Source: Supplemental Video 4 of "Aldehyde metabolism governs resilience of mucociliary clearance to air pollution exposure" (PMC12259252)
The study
The authors expose mice to diesel exhaust particles or naphthalene, which causes oxidative airway injury, and test what the aldehyde-detoxifying enzyme ALDH1A1 does for airway cilia and mucociliary transport.

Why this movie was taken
It tests Alda-1, a small-molecule ALDH activator. Wild-type mice received vehicle or Alda-1 from an implanted osmotic pump; three days later some were injected with naphthalene (200 mg/kg), and tracheas were isolated four days after that. Each trachea was opened, a drop of 0.5 µm fluorescent beads (red) was put on its luminal surface, and the beads were filmed by confocal microscopy. Cells and cilia are not labelled. Four panels, left to right: untreated + vehicle, untreated + Alda-1, naphthalene + vehicle, naphthalene + Alda-1. The methods give 136 ms between frames; the printed clock (00:00:00:00 to 00:00:01:22) may be playback timecode, so real duration is unsure. Scale bar 10 µm as printed. Tissue orientation is not stated.

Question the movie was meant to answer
How do beads move over the tracheal surface in each of the four conditions, and does the movement differ between them?

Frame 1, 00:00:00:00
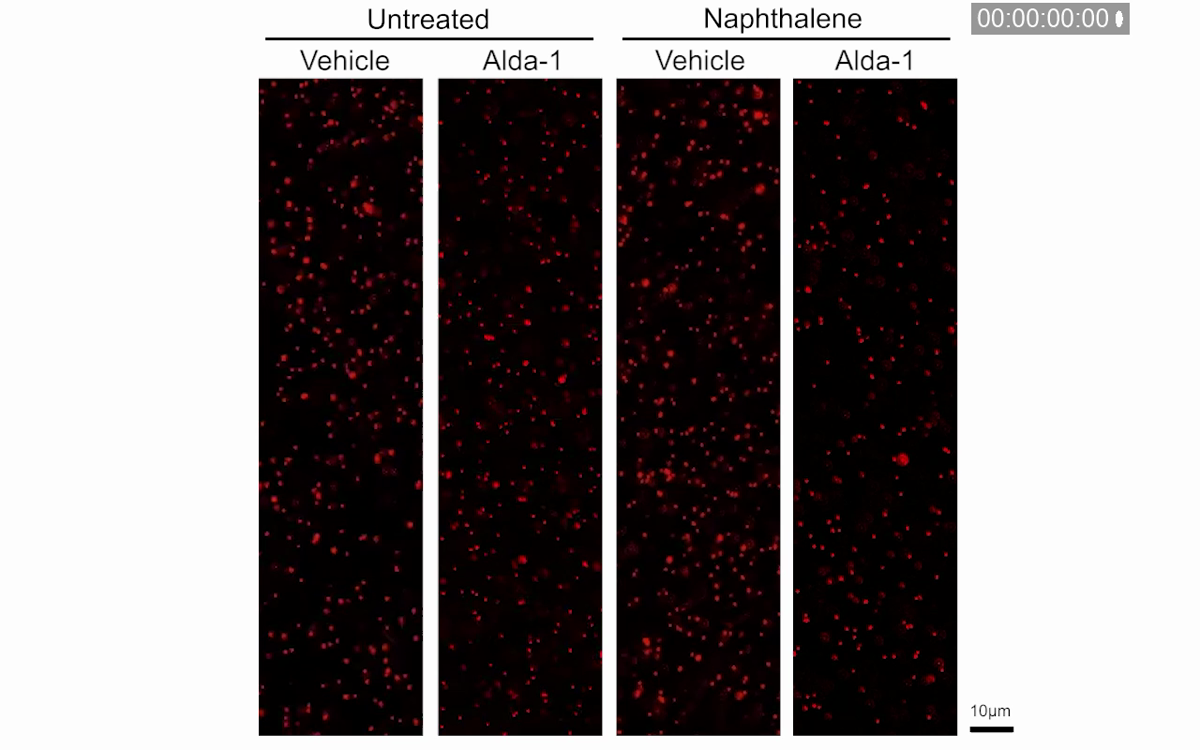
The tissue here is the mouse tracheal lining, where multiciliated cells sit among secretory (club and goblet) cells above basal cells. In a healthy airway, hundreds of motile cilia per multiciliated cell beat in coordinated waves through a thin watery layer and drive fluid and mucus toward the larynx. None of these cells is labelled; the 0.5 µm beads are passive tracers, so flow near the surface must be read from their paths.

Naphthalene is known from other work to be converted by cytochrome P450 in club cells into reactive metabolites, which deplete glutathione. The resulting lipid peroxidation yields aldehydes that can modify proteins, probably including those of neighbouring ciliated cells. Alda-1, given before the injury, tests whether boosting aldehyde removal preserves transport four days later.

At this moment beads lie scattered as mostly separate points over all four tracheas, with some larger spots that are probably small clumps or beads out of focus. No panel shows beads gathered into one large mucus-like raft. Bead density differs between panels, but this could simply reflect how each drop spread. A single frame carries no velocity, so ciliary function cannot yet be ranked; the test is whether beads move together, in which direction and how fast.

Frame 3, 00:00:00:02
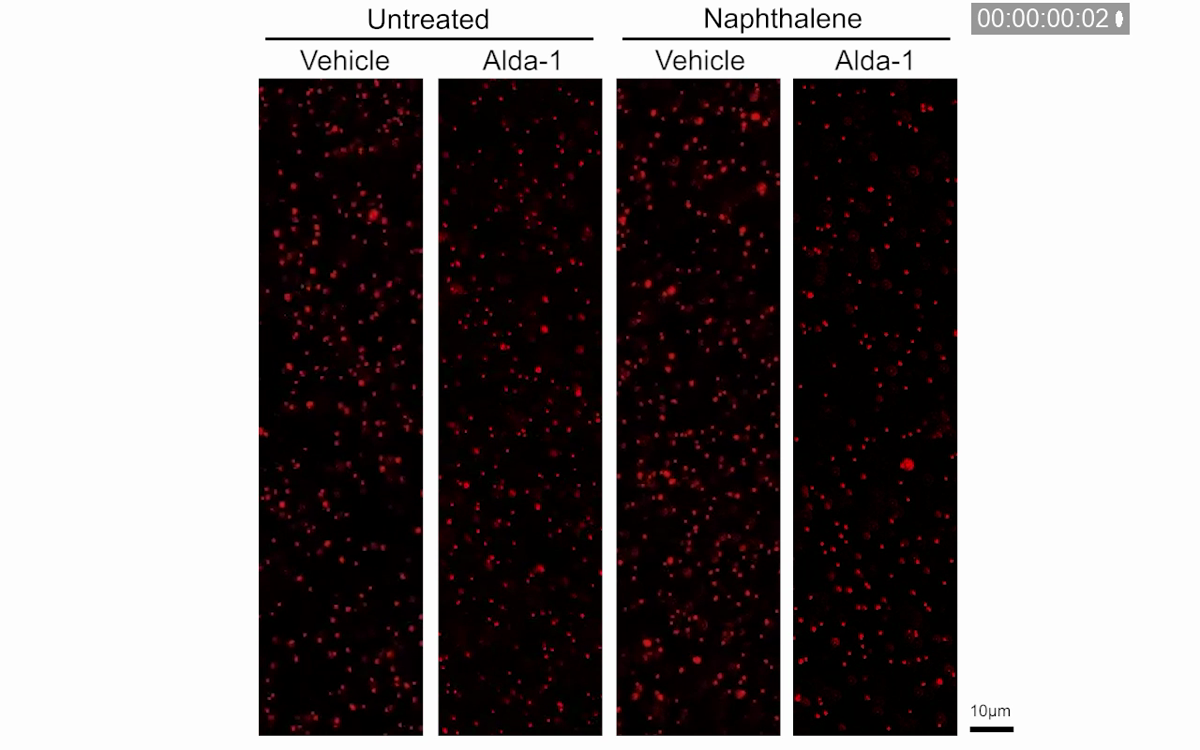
The untreated epithelia are moving the fluid over their surface, while the naphthalene + vehicle trachea barely moves its own. In both untreated tracheas, neighbouring beads shift together along a shared diagonal and keep their spacing, by roughly 2.4 µm with vehicle and 4 µm with Alda-1. That fits directional flow, probably from coordinated ciliary beating, better than diffusion, which would scatter the beads independently.

After naphthalene + vehicle, the shared shift is only about 0.3 µm, less than each bead's own Brownian jitter. That jitter is about as large as in the other panels, so the beads are free in similarly thin liquid at this height. Weak or uncoordinated beating or loss of cilia therefore explains the deficit better than stickier surface liquid would.

After naphthalene + Alda-1, the large clump travels about 1.7 µm, and flow rises from about 1.1 µm toward one end of the field to 2.6 µm toward the other. Transport is partly preserved but graded, which aldehyde removal might explain.

This is a brief sample of one field per condition, and settling flow in the drop could contribute, so the ranking is provisional. If the frames are 136 ms apart, the faster untreated flow is roughly 15 µm/s.

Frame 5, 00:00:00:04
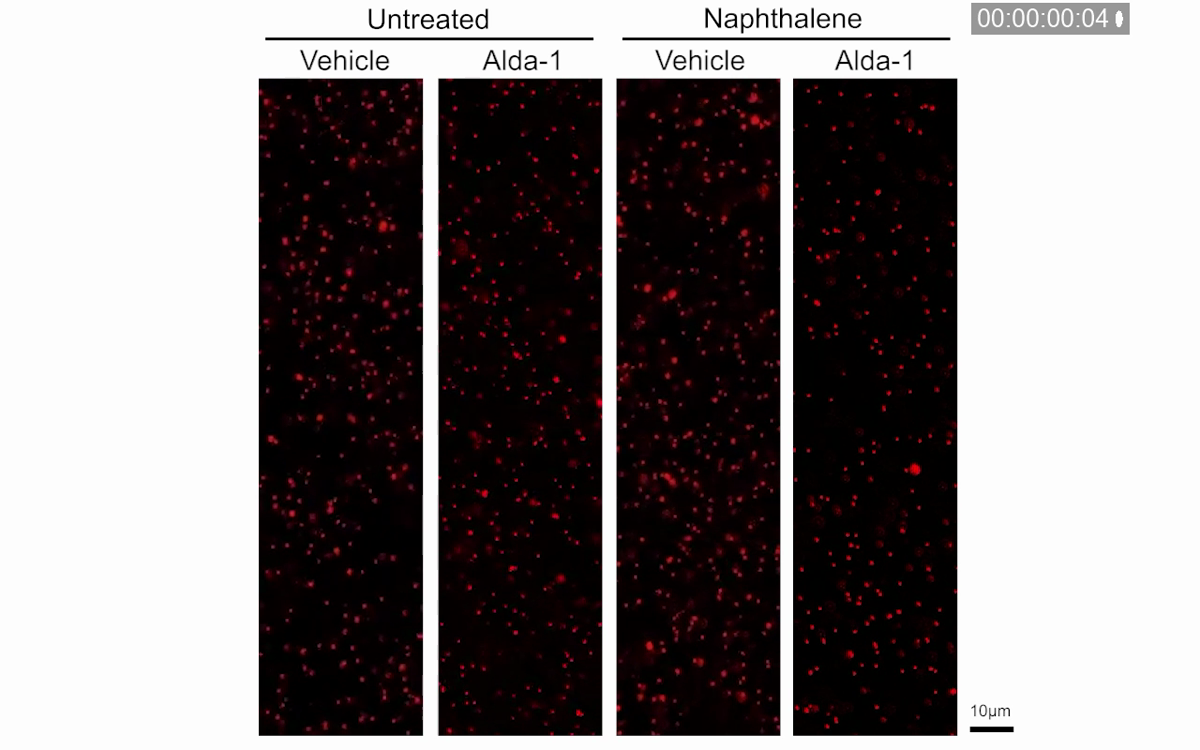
The two untreated epithelia keep driving their surface fluid in one sustained direction, as beating cilia aligned across many cells would do. With vehicle, beads move about 3.2 µm along the earlier diagonal and the bright clump about 3.5 µm; with Alda-1, beads move about 5 µm. The second tick carries four times the travel of the first in both, which reflects video resampling, so the earlier µm/s estimate is unreliable.

After naphthalene + vehicle, most recognisable beads shift under 1 µm, but largely the same way, by about 0.5 µm on average. This favours a weak residual drift beneath the Brownian jitter; feeble ciliary beating or passive flow in the drop could cause it.

After naphthalene + Alda-1, flow again rises along the field, from about 1.8 µm toward one end to 3.3 µm toward the other, where it matches untreated vehicle. Transport is therefore intermediate on average but graded, as would be expected if more ciliated cells were spared or had recovered toward one end, though a tilted focal plane sampling different heights could also explain it.

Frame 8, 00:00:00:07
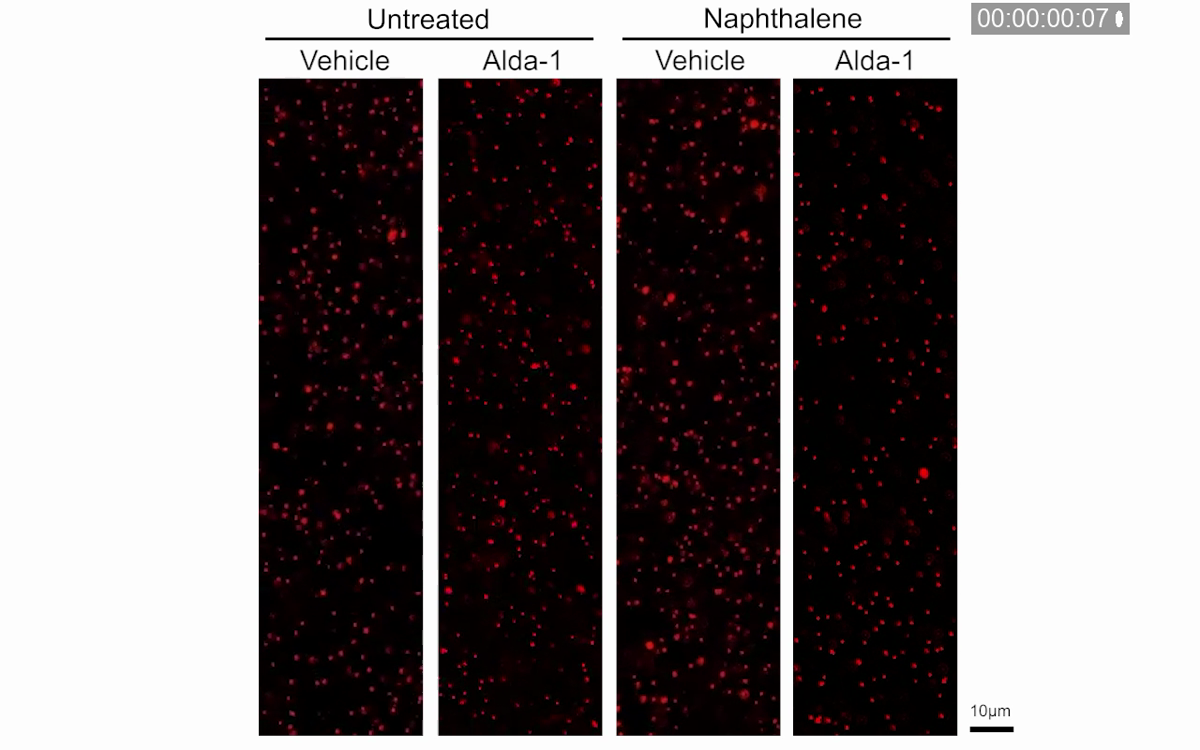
The untreated epithelia keep propelling fluid steadily along the same diagonals, with the bright clump and its neighbours in vehicle travelling about 3 µm and most recognisable beads in Alda-1 4.5-5 µm. A few Alda-1 beads cover nearly 5.5-6 µm; single beads in every panel wander by about half a micrometre beyond the shared flow, as Brownian motion would make them, so such outliers need not report faster cilia.

The naphthalene + vehicle trachea still lacks effective transport. Beads toward one end and in mid-field creep about 0.5 µm on average, while those toward the other barely move, so the shared drift noted earlier is not uniform across the field. Locally feeble beating, or passive flow over poorly beating cilia, could explain this.

After naphthalene + Alda-1, beads move about 1.5 µm toward one end, 2.3 µm in mid-field and 3 µm toward the other. The gradient along the field therefore persists, with the faster end keeping pace with untreated vehicle. That fits partial protection of ciliary function that varies across the tissue.

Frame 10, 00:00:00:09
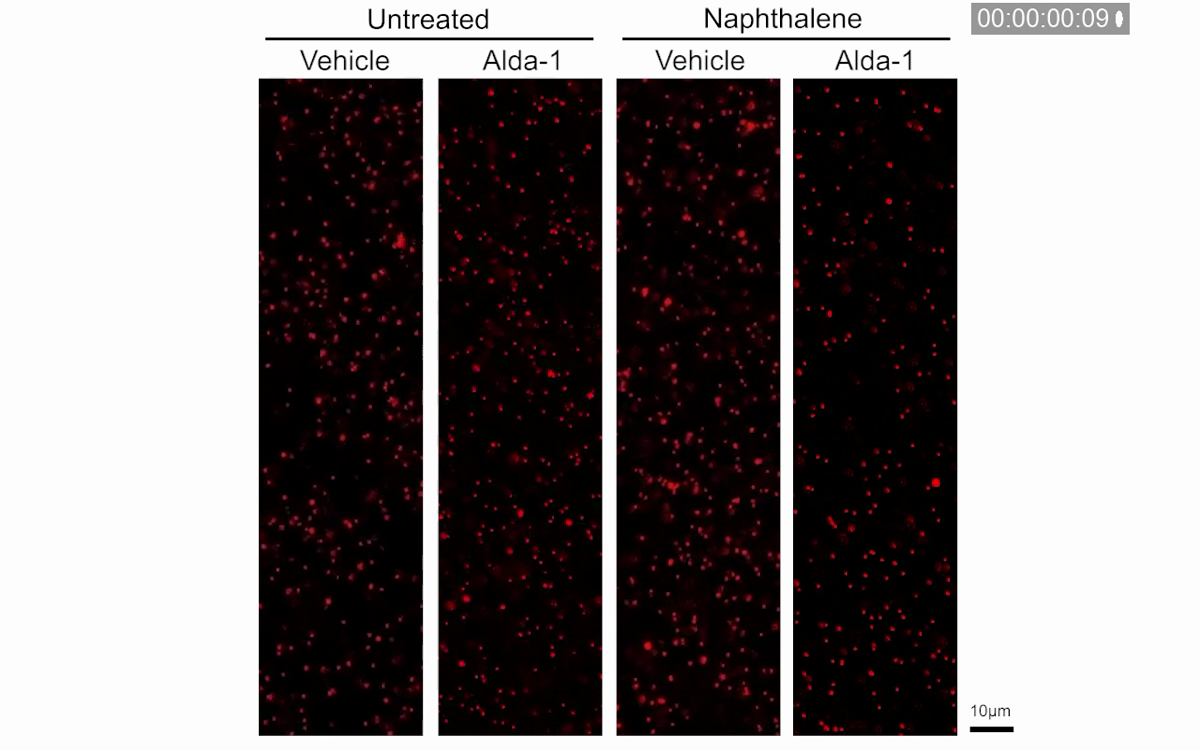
The naphthalene + Alda-1 epithelium sustains its graded transport without speeding up. Beads advance about 1.5 µm toward the slow end, 2.4 µm in mid-field and 3 µm toward the fast end, close to the last interval. The large clump covers about 3.6 µm, more than before, but the beads around it show no matching acceleration, so this step probably reflects its blurred centre and random jitter. The gradient may follow where more ciliated cells survived or recovered, or the height being sampled.

The untreated epithelia keep pumping along their established diagonals, with most tracked beads moving about 3 µm in vehicle and 4.5-5 µm in Alda-1. In vehicle, the clump travels about 2.6 µm, within the scatter of the single beads, so it need not be dragging on mucus.

After naphthalene + vehicle, beads drift about 0.5 µm on average, and adjacent clumps shift by different amounts, as Brownian jitter on such a weak drift would produce. That fits a lack of effective coordinated propulsion, without revealing whether cilia are lost, slowed or out of phase.

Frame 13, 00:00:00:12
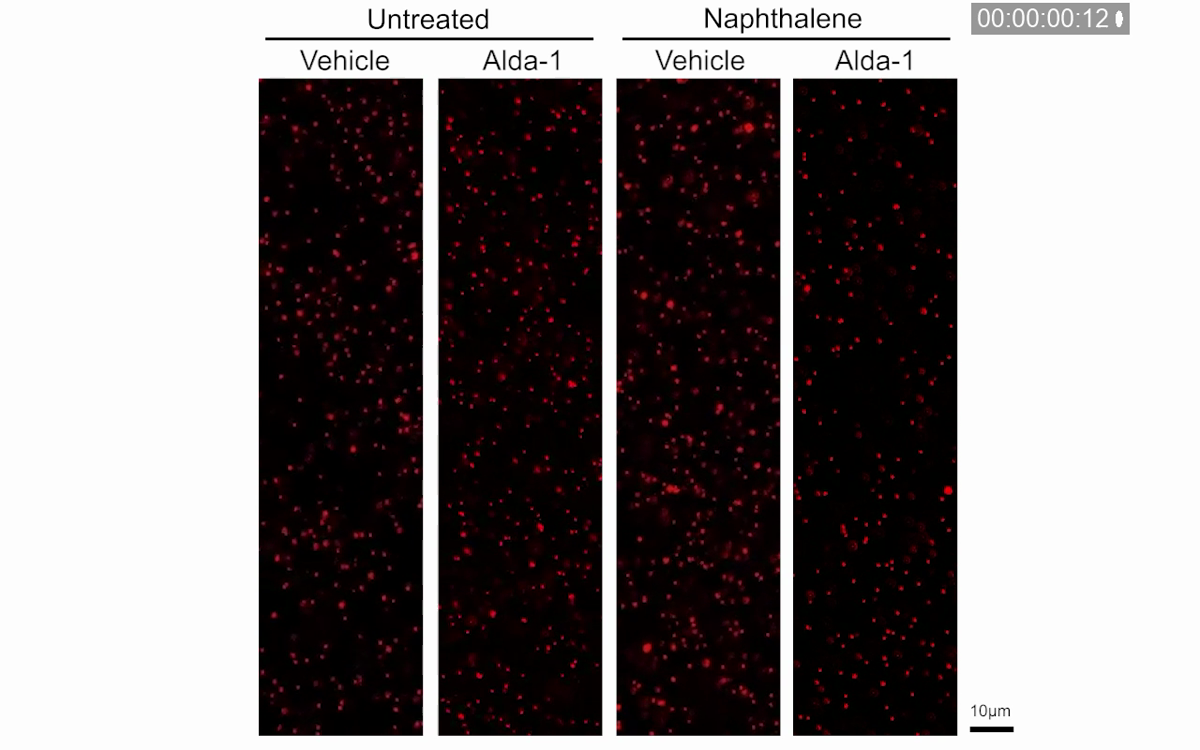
The untreated epithelia are still driving fluid along unchanged diagonals, as expected if ciliary beating stays aligned across many cells. With vehicle, the bright clump moves about 4.5 µm and recognisable single beads about 4 µm. With Alda-1, trackable beads cover about 5.5-6 µm. In both, about half of that travel falls in the last tick; because the shift is shared, resampling explains it better than a sudden change in beating.

The naphthalene + vehicle surface remains almost stalled: beads drift roughly 0.5-0.75 µm, mainly along the trachea panel's long axis and least toward one end, with random sideways jitter, so effective propulsion has not returned.

The naphthalene + Alda-1 epithelium sustains directional transport and its gradient. Beads move about 1.8 µm toward the slow end, 2.9 µm in mid-field and 3.8 µm toward the fast end, where flow equals that over untreated vehicle. The large clump, near mid-field, advances about 3.4 µm. This supports ciliary function that is nearly normal in one part of the field and reduced in another, although one field cannot separate uneven ciliation from height-dependent flow.

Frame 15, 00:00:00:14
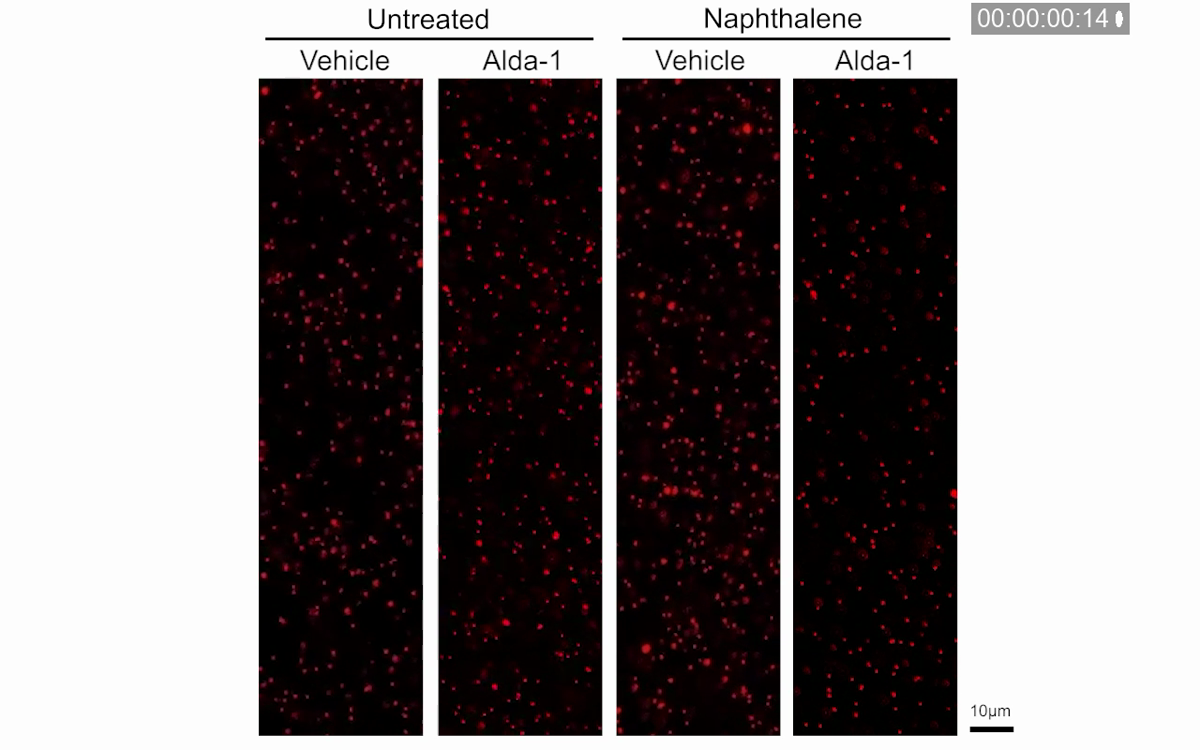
The untreated epithelia continue coordinated pumping along the same diagonals. Beads move together about 2.4 µm with vehicle and 3.5-4 µm with Alda-1. These distances are a third shorter than in the last note in both tracheas, and this interval spans two clock ticks rather than three, so beating has not evidently weakened. Comparisons of distance must allow for unequal intervals.

After naphthalene + vehicle, beads and large clumps shift only about 0.4-0.6 µm and keep nearly the same arrangement. This epithelium still generates little net flow, whether its cilia are lost, slow or poorly aligned.

After naphthalene + Alda-1, beads travel about 1.2 µm toward the slow end, 2.1 µm in mid-field and 2.6 µm toward the fast end, in a broadly shared direction. The slow-to-fast contrast is about what it was, so it belongs to this tissue or its focal plane rather than to any one clump. The large clump now reaches the field's edge, where its centre is hard to place. Directional transport remains intermediate overall, consistent with uneven partial protection.

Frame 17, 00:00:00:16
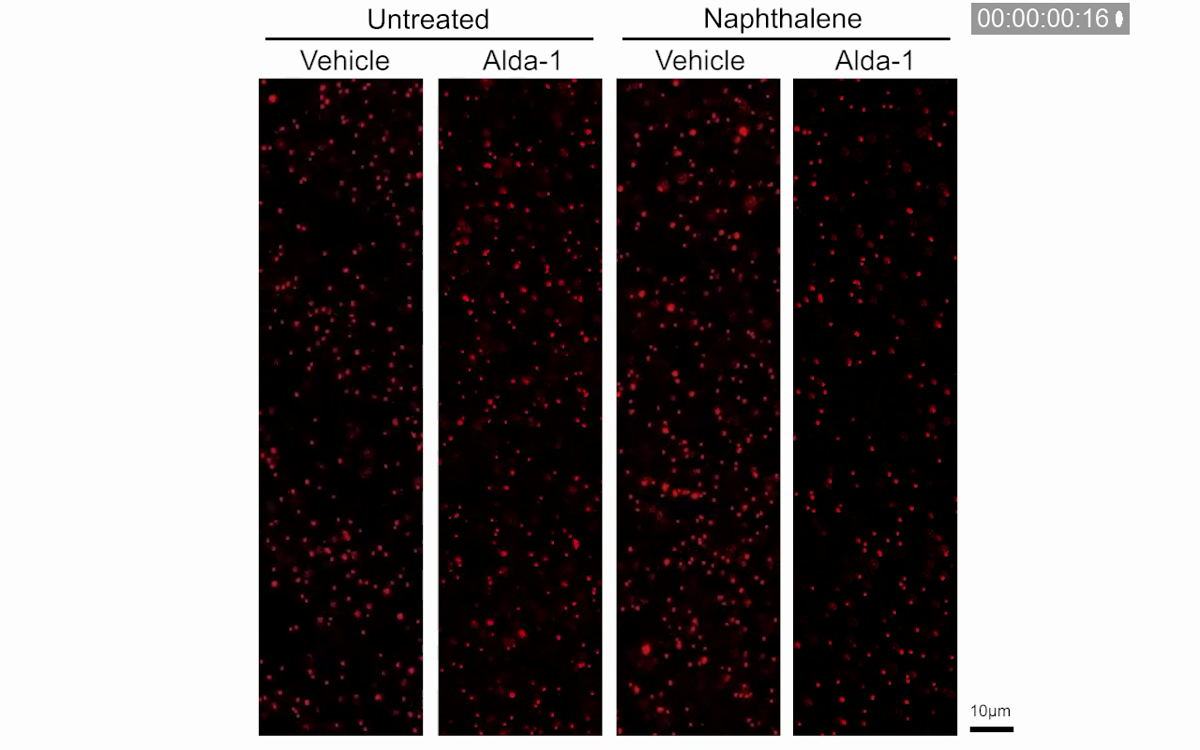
The untreated epithelia keep pumping along the same diagonals. Beads travel about 3 µm together with vehicle and 4.5-5 µm with Alda-1, again mostly in the second tick. Both tracheas cover about a quarter more than in the last two-tick interval, and a gain shared by separate tissues points to video timing rather than faster beating. In the Alda-1 trachea, a small bead cluster blurs yet keeps pace with its sharp neighbours, so it has probably shifted in height within similarly moving fluid. This gives no sign of a steep speed gradient there. The untreated Alda-1 lead persists, but one field cannot separate a drug effect from local variation in cilia.

After naphthalene + vehicle, beads drift about 0.5 µm on average, a little more toward one end, so net propulsion remains poor.

After naphthalene + Alda-1, the large clump leaves the field, yet beads still advance about 1.6 µm toward the slow end, 2.3 µm in mid-field and 3.3 µm toward the fast end. The graded flow therefore did not depend on that clump, which fits uneven preservation of ciliary transport.

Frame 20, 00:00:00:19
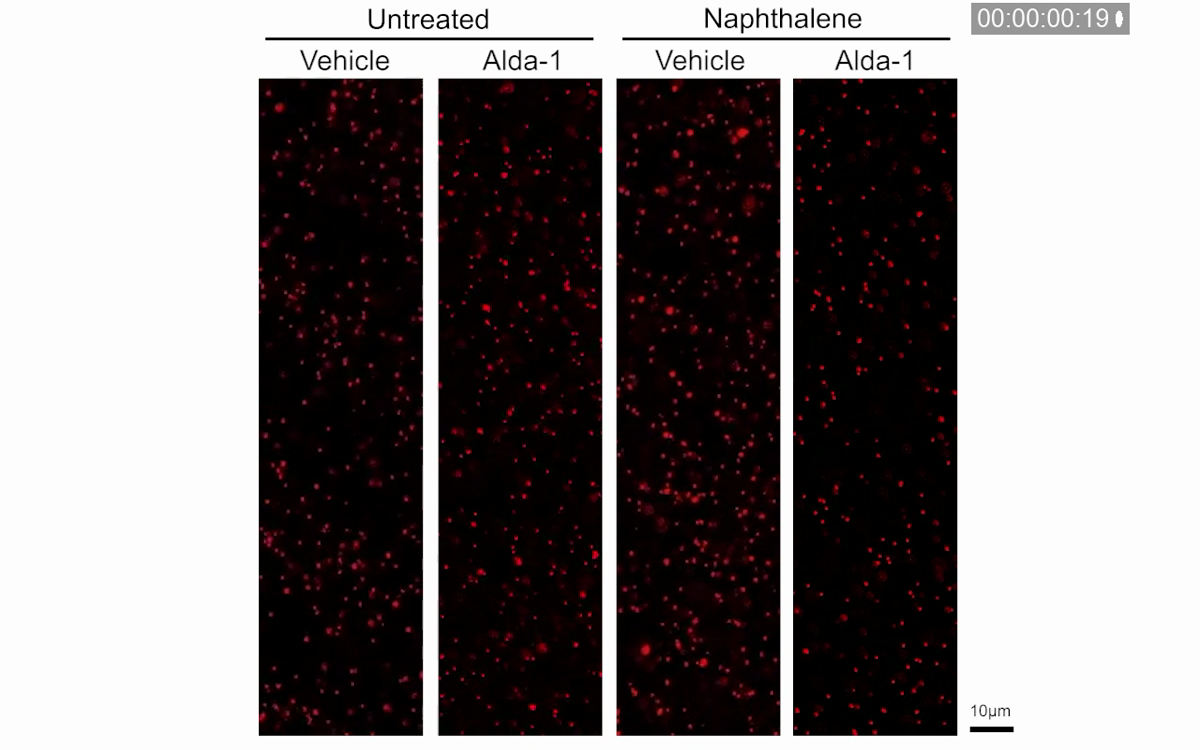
The untreated epithelia keep driving fluid along their established diagonals. With vehicle, the beads travel about 3 µm, a few nearly 4 µm. With Alda-1, beads move about 4.7 µm, close to the last interval's distance although this one spans three clock ticks. Only about a fifth of that travel falls in the first tick, in the injured panels too, so the cilia need not have slowed. Equal tick counts do not make a clean test of pace, and comparing panels within an interval is safer.

After naphthalene + vehicle, beads creep about 0.5-0.6 µm over most of the field and half that toward one end, and a row of bright beads dims as it probably leaves focus. This surface still lacks effective coordinated propulsion.

After naphthalene + Alda-1, beads advance by about 1.6 µm toward the slow end, 2.3 µm in mid-field and 3.1 µm toward the fast end, which again equals untreated vehicle. The graded transport thus persists, as partly preserved or recovered ciliary beating would produce, but beads cannot show which aldehyde-sensitive step was protected.

